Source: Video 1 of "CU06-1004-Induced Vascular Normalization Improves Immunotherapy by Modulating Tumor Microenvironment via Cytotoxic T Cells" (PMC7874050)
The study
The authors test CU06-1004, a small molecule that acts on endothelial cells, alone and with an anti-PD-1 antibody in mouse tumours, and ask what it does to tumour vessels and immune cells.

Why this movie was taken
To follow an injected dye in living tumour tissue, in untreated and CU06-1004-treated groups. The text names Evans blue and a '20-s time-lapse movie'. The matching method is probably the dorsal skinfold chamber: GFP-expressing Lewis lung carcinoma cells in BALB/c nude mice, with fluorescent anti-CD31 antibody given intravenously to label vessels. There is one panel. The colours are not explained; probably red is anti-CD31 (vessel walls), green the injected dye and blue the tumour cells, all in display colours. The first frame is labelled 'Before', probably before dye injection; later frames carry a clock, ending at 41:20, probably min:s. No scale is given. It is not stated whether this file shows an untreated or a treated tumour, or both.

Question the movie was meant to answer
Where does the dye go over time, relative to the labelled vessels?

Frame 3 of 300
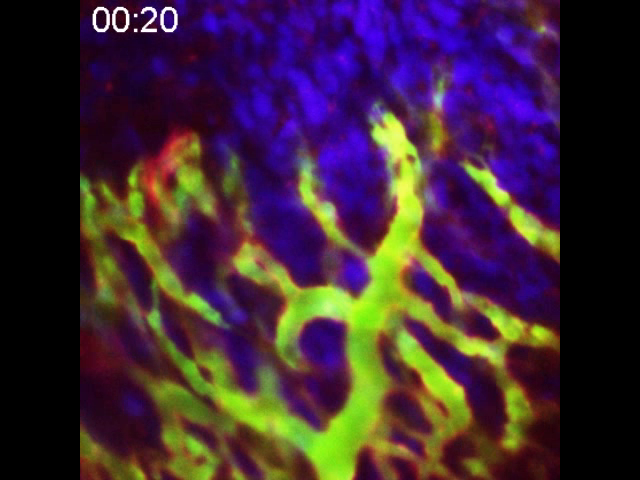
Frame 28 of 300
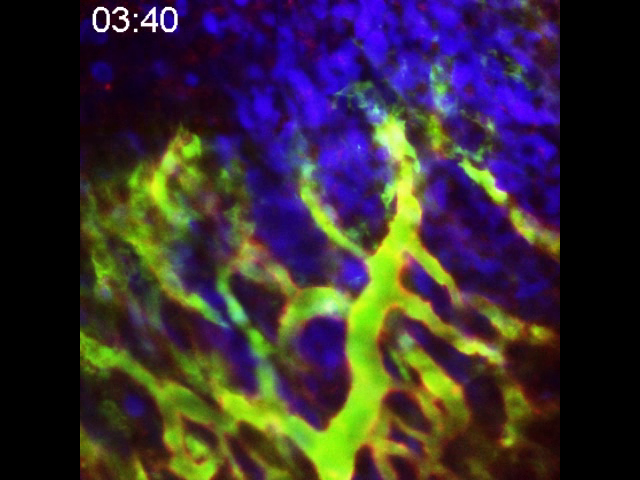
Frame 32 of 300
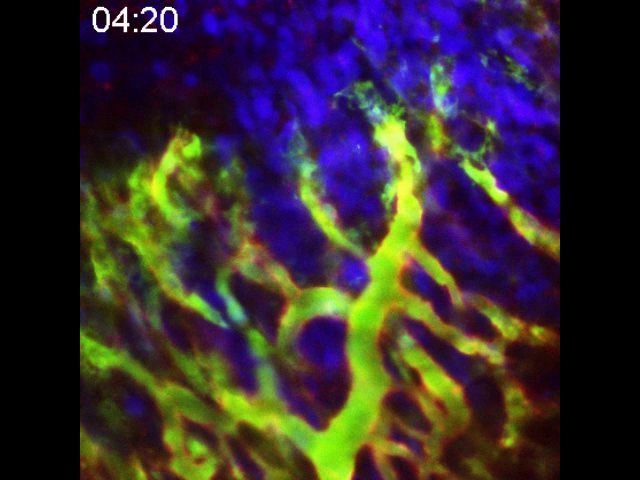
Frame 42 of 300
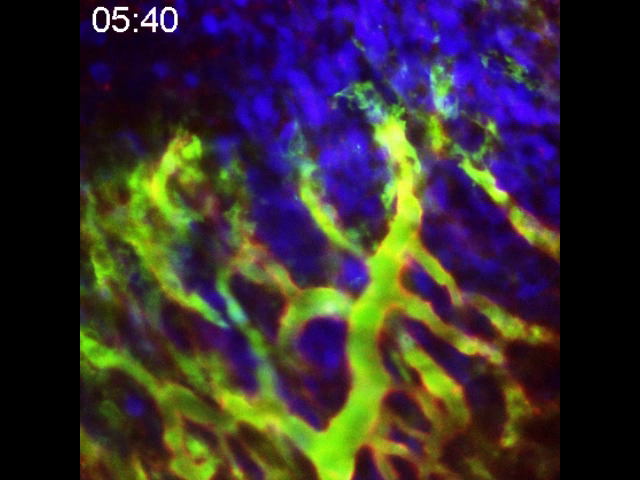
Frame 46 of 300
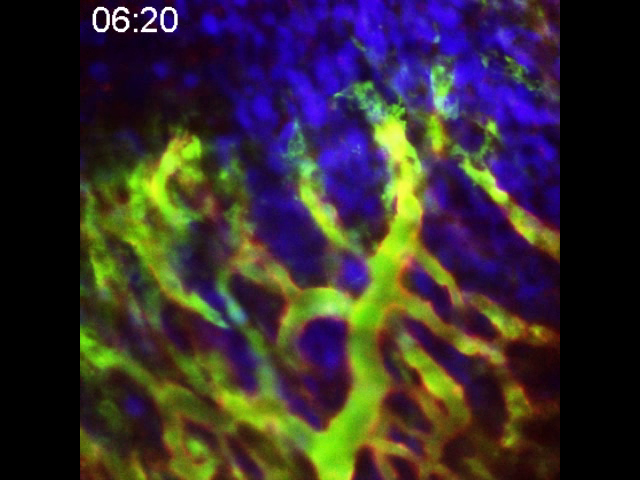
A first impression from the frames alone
The last part of the network to fill becomes its leakiest part. Seen: at 00:20, when nearly every vessel holds dye, part of the far-left cluster is still CD31-positive with little dye. It fills within the next moments. Between about 06:20 and 14:20 the tissue around this cluster becomes the largest dye-loaded area in the field. Established: tumour vessels can combine sluggish flow with high permeability, and high interstitial pressure can slow flow. Inference: slow flow and weak barrier may share a cause here, either because fluid loss stalls flow or because immature, poorly sheared endothelium has loose junctions. If so, arrival delay in the first 40 s could predict later leakage, vessel by vessel. This is one cluster, and the thin left branch and trunk tip also leak although they fill earlier, so the link may not be general.

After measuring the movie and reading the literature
Late-filling tumour vessels only weakly predict dye leak
In one mouse tumour, a loop of vessel fills with dye about 20 seconds after its neighbours and later sits inside a large leak, but the leak is earlier and stronger beside a neighbouring vessel that filled among the first, so slow filling does not mark the source of the leak.

What could not be tested comes first: there is one plane, one usable tumour, two time points during filling, and no measure of flow speed or wall maturity. Nothing here can show a shared cause of slow flow and leak.

The reader saw a far-left tangle of vessel still red when the rest of the tree held dye, and later saw that side become a broad leak. Both sights are real. At 0:20, 94% of CD31-labelled pixels carry dye. Of nine late-filling patches, the outer limb of this loop is the largest and the only one with strong CD31; it fills by 0:40. Dye in the left tissue then rises about sixfold by 14:20 while the right control stays low. Brightness steps affect the whole picture, but between them the left tissue brightens while the trunk dims.

The title does not hold. A lower-left branch and a thin tube fill as late as the loop. And the loop is not the source of the leak: tissue nearest to it gains 49 by 14:20, against 139 beside the left long vessel, which already held dye at 0:00. The order is the same in four of four analysis settings, though this is one loop against one vessel, chosen after seeing the map. Over the whole left bed, late and early segments leak alike (74 vs 68). Of the 13 leakiest tiles, six had filled early.

Several measurements point the other way. Across the field, poor filling at 0:20 goes with leak at rho -0.45 (6:20) and -0.34 (14:20), more than shifted maps give. It survives on labelled lumens without the cluster at 6:20, then fades; with dye at 0:00 it is near nothing. Left tissue near late segments more often lights up before 5 min (29% vs 11%), mostly beside the lower-left branch and tube, and on the right late segments leak more than early ones (53 vs 26). But eight of nine late patches have hardly any CD31, so slow 'filling' there may itself be dye outside the wall (inference).

The other movie cannot decide: its arrivals fall at a refocus.

The paper reports leakage with and without CU06-1004, not arrival order; its Figure S3 could not be opened. Leaky vessels being poorly perfused is already reported for Sac-1004-treated tumours, and leak with slower flow in skin. The likeliest reading is a patchy leak of a whole bed that contains one slow loop. A weak early link between late arrival and leak remains possible.

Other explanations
1. Slow flow and weak barrier share a cause (the reader's claim). For: weak whole-field correlation, right-hand and lower-left late segments leaking early; poor perfusion of leaky vessels is accepted. Against: the cluster it was built on leaks less than the early vessel beside it. About 15% as main cause here.
2. Terminal segments fill last because they are farthest from the feeder and leak because they are immature. For: late patches at trunk tip, left twig tip and upper right; right late vs early 53.4 vs 25.7. Against: low CD31 makes this partly circular; maturity not stained. About 35% as a contributor, overlapping the others.
3. Depth: the loop looks red because its lumen is out of plane, or left dye rises from below. For: one plane, focus/gain steps. Against: the loop fills brightly at 0:40 in the same plane without measured drift. Not excluded for the leak source; about 20%.
4. Display or gain artefact. Against: left rises while trunk falls and right stays dark. Under 3%.

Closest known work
Nearest: PMC4058043 (opened), Sac-1004 in B16F10/LLC tumours: less leakage goes with more perfused vessels, and leakiness is said to raise interstitial pressure and impede perfusion. Same leak-perfusion link; section- and tumour-level, not arrival time per vessel.
PMC6048163 (opened): VEGFA in mouse ear skin; capillary leak coincides with dilation and slower red-cell flow, slowing tending to follow. Same pairing in vessels; normal skin, induced leak.
PMC3315578 (opened): live dextran leak in tumour xenografts on chick membrane; no arrival-delay analysis in passages read.
PMC3734291 (opened) and PMC6588205 (opened): models of leaky tumour networks; the first treats extravasated fluid as orders of magnitude below blood flow, which argues against fluid loss alone stalling flow.
PMC3792933 (opened): DCE-MRI against uptake, voxel scale. PMC7917988 (opened): review of irregular flow and leak.
Left as new: only a weak segment-by-segment link between dye arrival in the first 20 s and early leak, in one tumour. No paper testing this came up in ten searches, a limited search.

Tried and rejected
Frame-mean brightness as leak measure: shared steps. Naive tile p-values: tiles are not independent; replaced by toroidal shifts and position partials. Whole-mask fill times: redone on CD31-positive lumens and with a CD31-only mask. First comparison of the late apex by a box around it (gain 112, onset 10.3 min): replaced by tissue nearest to late pixels (49, 15.7 min), since the box took in tissue of early neighbours; both give the same order. Pooled 'near late' tissue: split by patch, because cluster, lower-left branch and tube behave differently. Video 2 arrival against leak: rejected, refocus at 9:20. Positive control: the leak measure finds the visible left bed and stays low on the right.

